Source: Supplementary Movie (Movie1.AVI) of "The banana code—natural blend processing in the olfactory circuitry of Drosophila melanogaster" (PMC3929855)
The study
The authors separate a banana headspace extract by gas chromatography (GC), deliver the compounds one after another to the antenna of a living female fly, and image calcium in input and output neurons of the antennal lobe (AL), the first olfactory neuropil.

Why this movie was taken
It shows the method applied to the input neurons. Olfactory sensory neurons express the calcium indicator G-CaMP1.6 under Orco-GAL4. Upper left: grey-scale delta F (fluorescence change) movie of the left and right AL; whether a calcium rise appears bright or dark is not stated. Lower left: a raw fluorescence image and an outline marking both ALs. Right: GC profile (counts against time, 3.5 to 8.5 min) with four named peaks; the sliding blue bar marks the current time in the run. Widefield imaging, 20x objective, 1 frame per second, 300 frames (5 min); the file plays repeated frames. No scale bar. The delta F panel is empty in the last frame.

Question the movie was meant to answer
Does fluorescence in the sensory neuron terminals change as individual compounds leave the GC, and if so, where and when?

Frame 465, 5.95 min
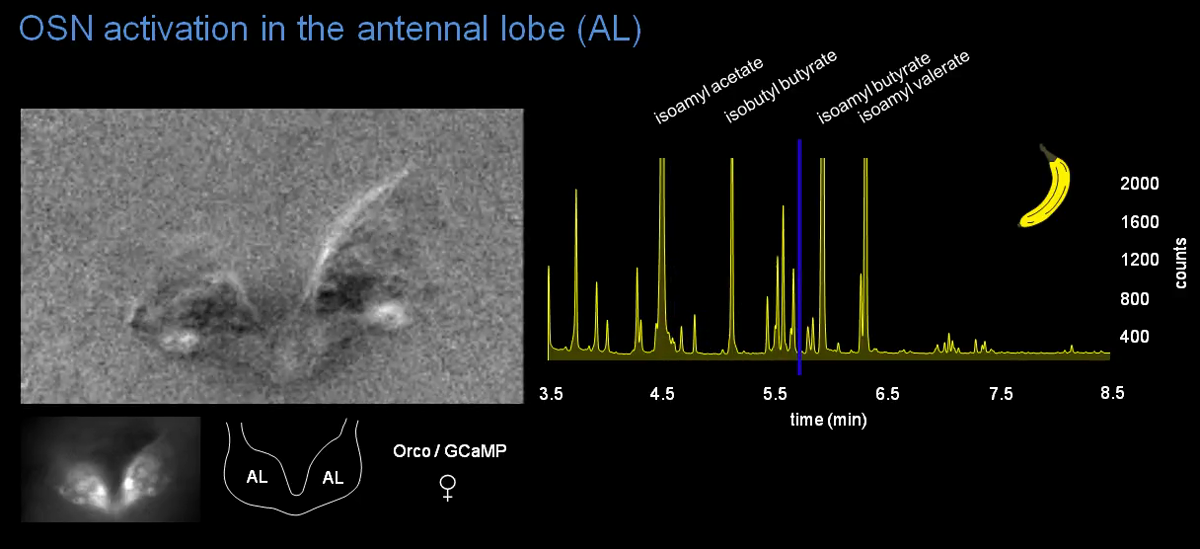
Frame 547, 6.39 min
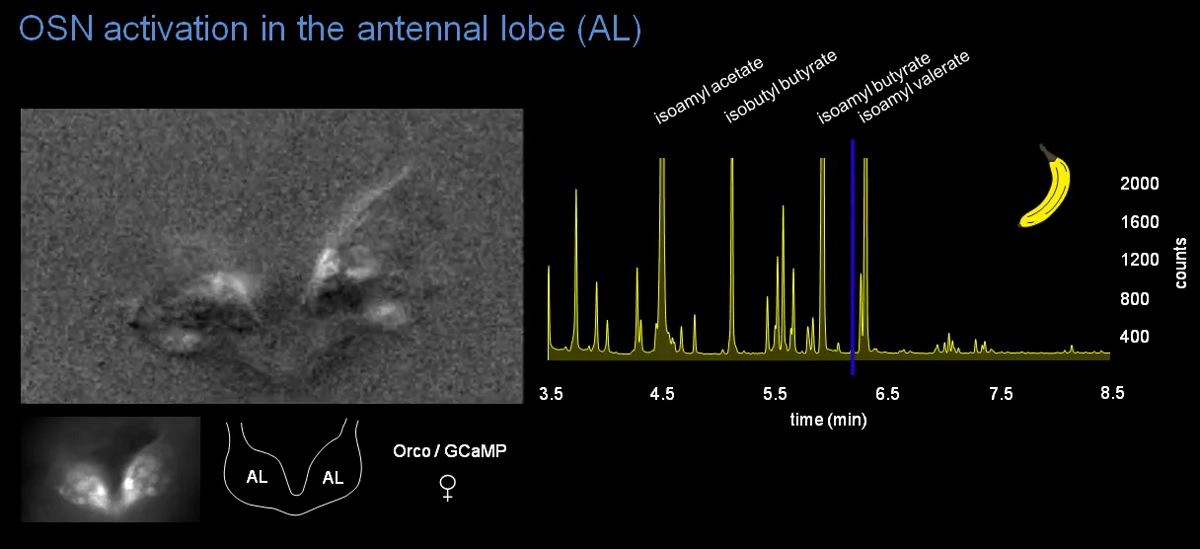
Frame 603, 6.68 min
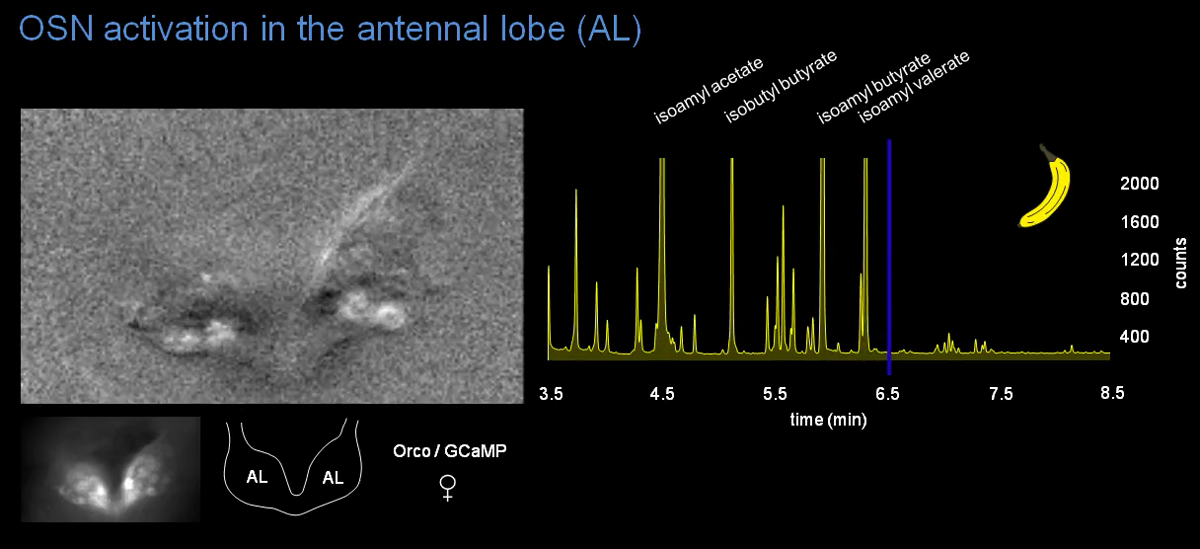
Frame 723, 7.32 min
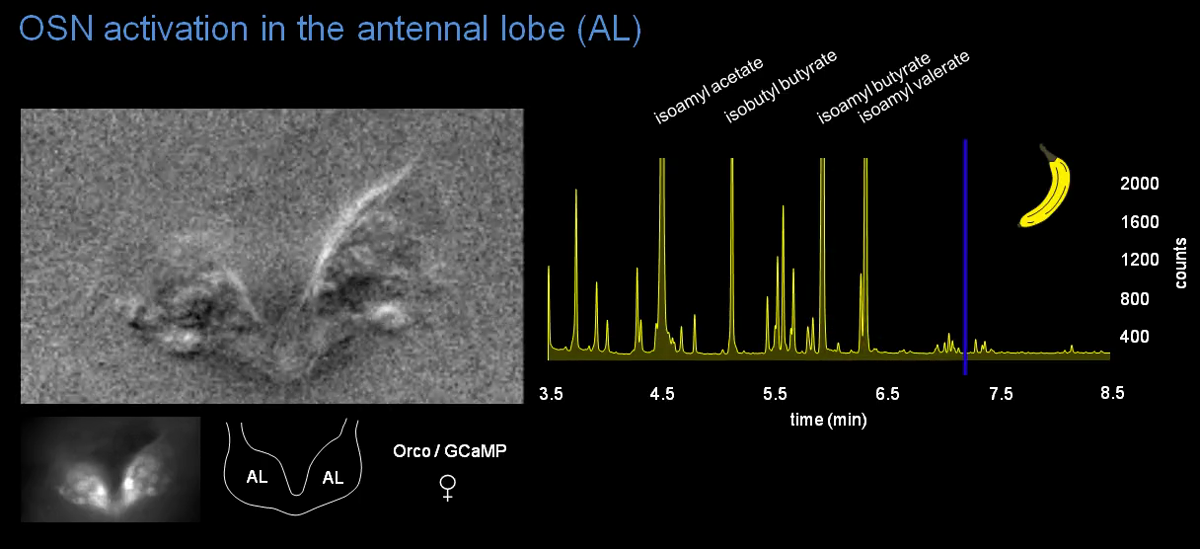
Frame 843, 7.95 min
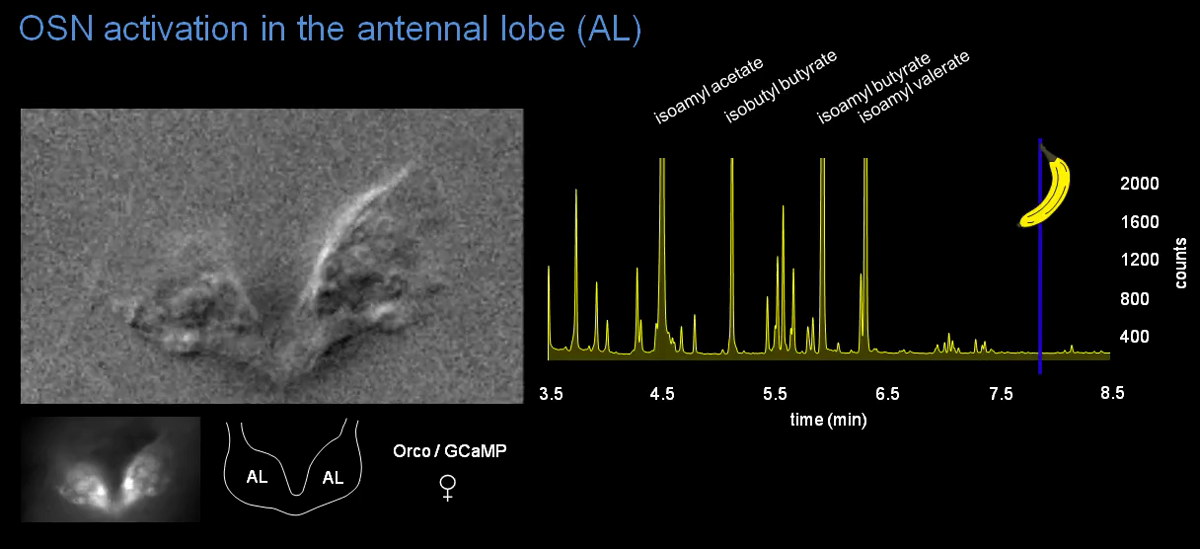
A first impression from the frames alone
One receptor channel switches from brief responses to a signal lasting about three minutes. The lateral pair first answered the twin peaks near bar time 4.3 for about five seconds, then its sites went dark. It answered briefly again near 4.79. It came on near bar 5.42, about two seconds before the first peak of the dense cluster, and never returned to its start level before recording ended near 8.5, declining only slowly after about 7 min. During that time medial, upper, outer and intermediate pairs switched on and off within seconds beside it. Because the same terminals had shut off quickly before, slow G-CaMP kinetics or slow calcium clearance is a weak explanation. Inference: a particular ligand in or just before the cluster may leave its receptor slowly and drive persistent firing, or the neurons may enter a sustained state after repeated stimulation. Similar persistence for nearly 220 seconds is known for one adult sensory neuron class with particular odorants (PMC4735300). A lasting displacement of a bright glomerulus would not explain the timed earlier responses but could add to the plateau.

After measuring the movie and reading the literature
One smell channel stays on for three minutes
While banana odours reached one fly one after another, a matched pair of smell-processing units answered an early odour for about five seconds but later switched on within a second and stayed bright until recording stopped three minutes later; the paper's own five-fly graph shows the same course, its text does not mention it, and the cause is untested.

The tests that would settle the cause (single-compound pulses, clean air, a calcium-insensitive reference, spike recordings) cannot be run from this file. What follows is one plateau, in both lobes of one fly, plus one published five-fly mean.

In a living fly, banana compounds leaving a gas chromatograph drive separate classes of olfactory sensory neuron, whose terminals form paired glomeruli. The medial pair flashes near individual peaks and is dark again within seconds. The lower outer pair behaves otherwise. Because the grey scale is reset in each frame, I measured it in units of background noise against a local ring. It answers the twin peaks near 4.3 min, reaching 10 and 15 units, is near zero about five seconds later and dips below baseline. A small response follows at 4.79. At bar time 5.42 both sides jump within one imaging frame (0.8 to 7.2; 0.2 to 9.4), about a second before the first cluster peak. All later frames stay above baseline plus three SD for at least 3.06 min. The plateau sits within a pixel of the early response, and a rank test that ignores scaling agrees.

Displacement is a partial concern. It does not explain the onset, but late in the run the left spot splits and the residual of a crude motion fit becomes small, so the late height is uncertain.

The paper's Figure 2 already plots this course for DL5 sensory neurons: transient near 50 s, step near 115 s, slow decline. The text is silent. The figure also limits the claim: DL1 steps as well, so 2 of 15 sensory traces do so, and projection neurons of VM2 and D rise at about the same time as those of DL5. "One channel" holds for the movie, not strictly for the figure.

The reader's argument against slow indicator kinetics holds, since the same terminals had just shut off. Lasting activation by one ligand is the leading explanation and has precedent in other fly receptors (PMC4735300). Nothing here separates it from odour that keeps arriving or from a sustained neural state; I give it 0.45.

One consequence is worth checking. Responses were read at peak frames, and the heat map gives DL5 raised values for most compounds from butyl butyrate to isoamyl isovalerate. A plateau read repeatedly would do that. This is inference, not shown.

Overall: real, already plotted but undiscussed, of a known kind, cause unresolved.

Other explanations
1. Lingering delivery: a ligand sticks in the 12-cm Pasteur pipette or tubing, or tails from the column. For: sharp on, slow decay, no clean-air control. Against: DM2-like medial sites return in seconds, but that does not test a compound seen only by DL5. 0.25.
2. Repeated re-excitation by later compounds. For: Figure 3 gives DL5 raised values for many of them. Against: no gaps though the channel had shut off in about 5 s; plateau persists at 7.5-8.48 min with almost no counts. 0.08.
3. Sustained neuronal, presynaptic or network state after repeated stimulation. Not excluded; Figure 2's upward shifts in several projection-neuron traces leave room for a wider state change. 0.12.
4. Displacement or bleaching correction. As sole cause 0.03: one-frame onset in both lobes and no jump in fitted shift terms. As a contributor late in the run, likely: small absolute residuals and split spot. The regression is crude (mean R2 0.55) and absorbs real signal.
5. Per-frame display scaling: excluded as cause by ranks.
6. Slow G-CaMP or failed calcium clearance: weak given the early shut-off. 0.05.

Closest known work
Nearest: PMC3929855 itself (opened), Figure 2, the same DL5 trace without comment. Left as new: only the reading that one ligand holds Or7a neurons on, and that Figure 3 may count the plateau repeatedly; both untested.
PMC4735300 (opened): 0.5-s pulses give tonic firing for minutes (about 220 s for methyl propionate) in Or42b, with prolonged activators for Or22a and Or85b. Same kind; other receptors, spikes, single synthetic odours. It cites Montague 2011, which I could not open.
PMC4621432 (opened by search terms): Or7a ligands; no minutes-long response in the passages returned.
PMC5490255 (opened by search terms): GC-coupled antennal-lobe recording, E2-hexenal drives DL5, a long-lasting Or42b calcium response to ethyl butyrate, impurity effects.
PMC5960692 (opened by search terms): odour-specific post-odour activity in sensory axons; not a three-minute step in the passages read.
No paper on prolonged Or7a activation found in eight searches; full texts not searchable.

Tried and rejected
Raw grey values, because of per-frame scaling. Caption times, because the bar runs differently (frame 93 is bar 3.64, frame 407 is bar 5.42). One run failed for memory. Motion regression as proof against displacement: too crude, and its late absolute residual is small. Projection-neuron DL5 rise as proof of odour input: withdrawn, since other projection-neuron traces rise then as well. Looking for a separate DL1 step in the movie: none; one spot per lobe until about 6.3 min, though overlap cannot be resolved in widefield. Naming the ligand: the only clue is elution between isobutyl butyrate and butyl butyrate; not attempted.

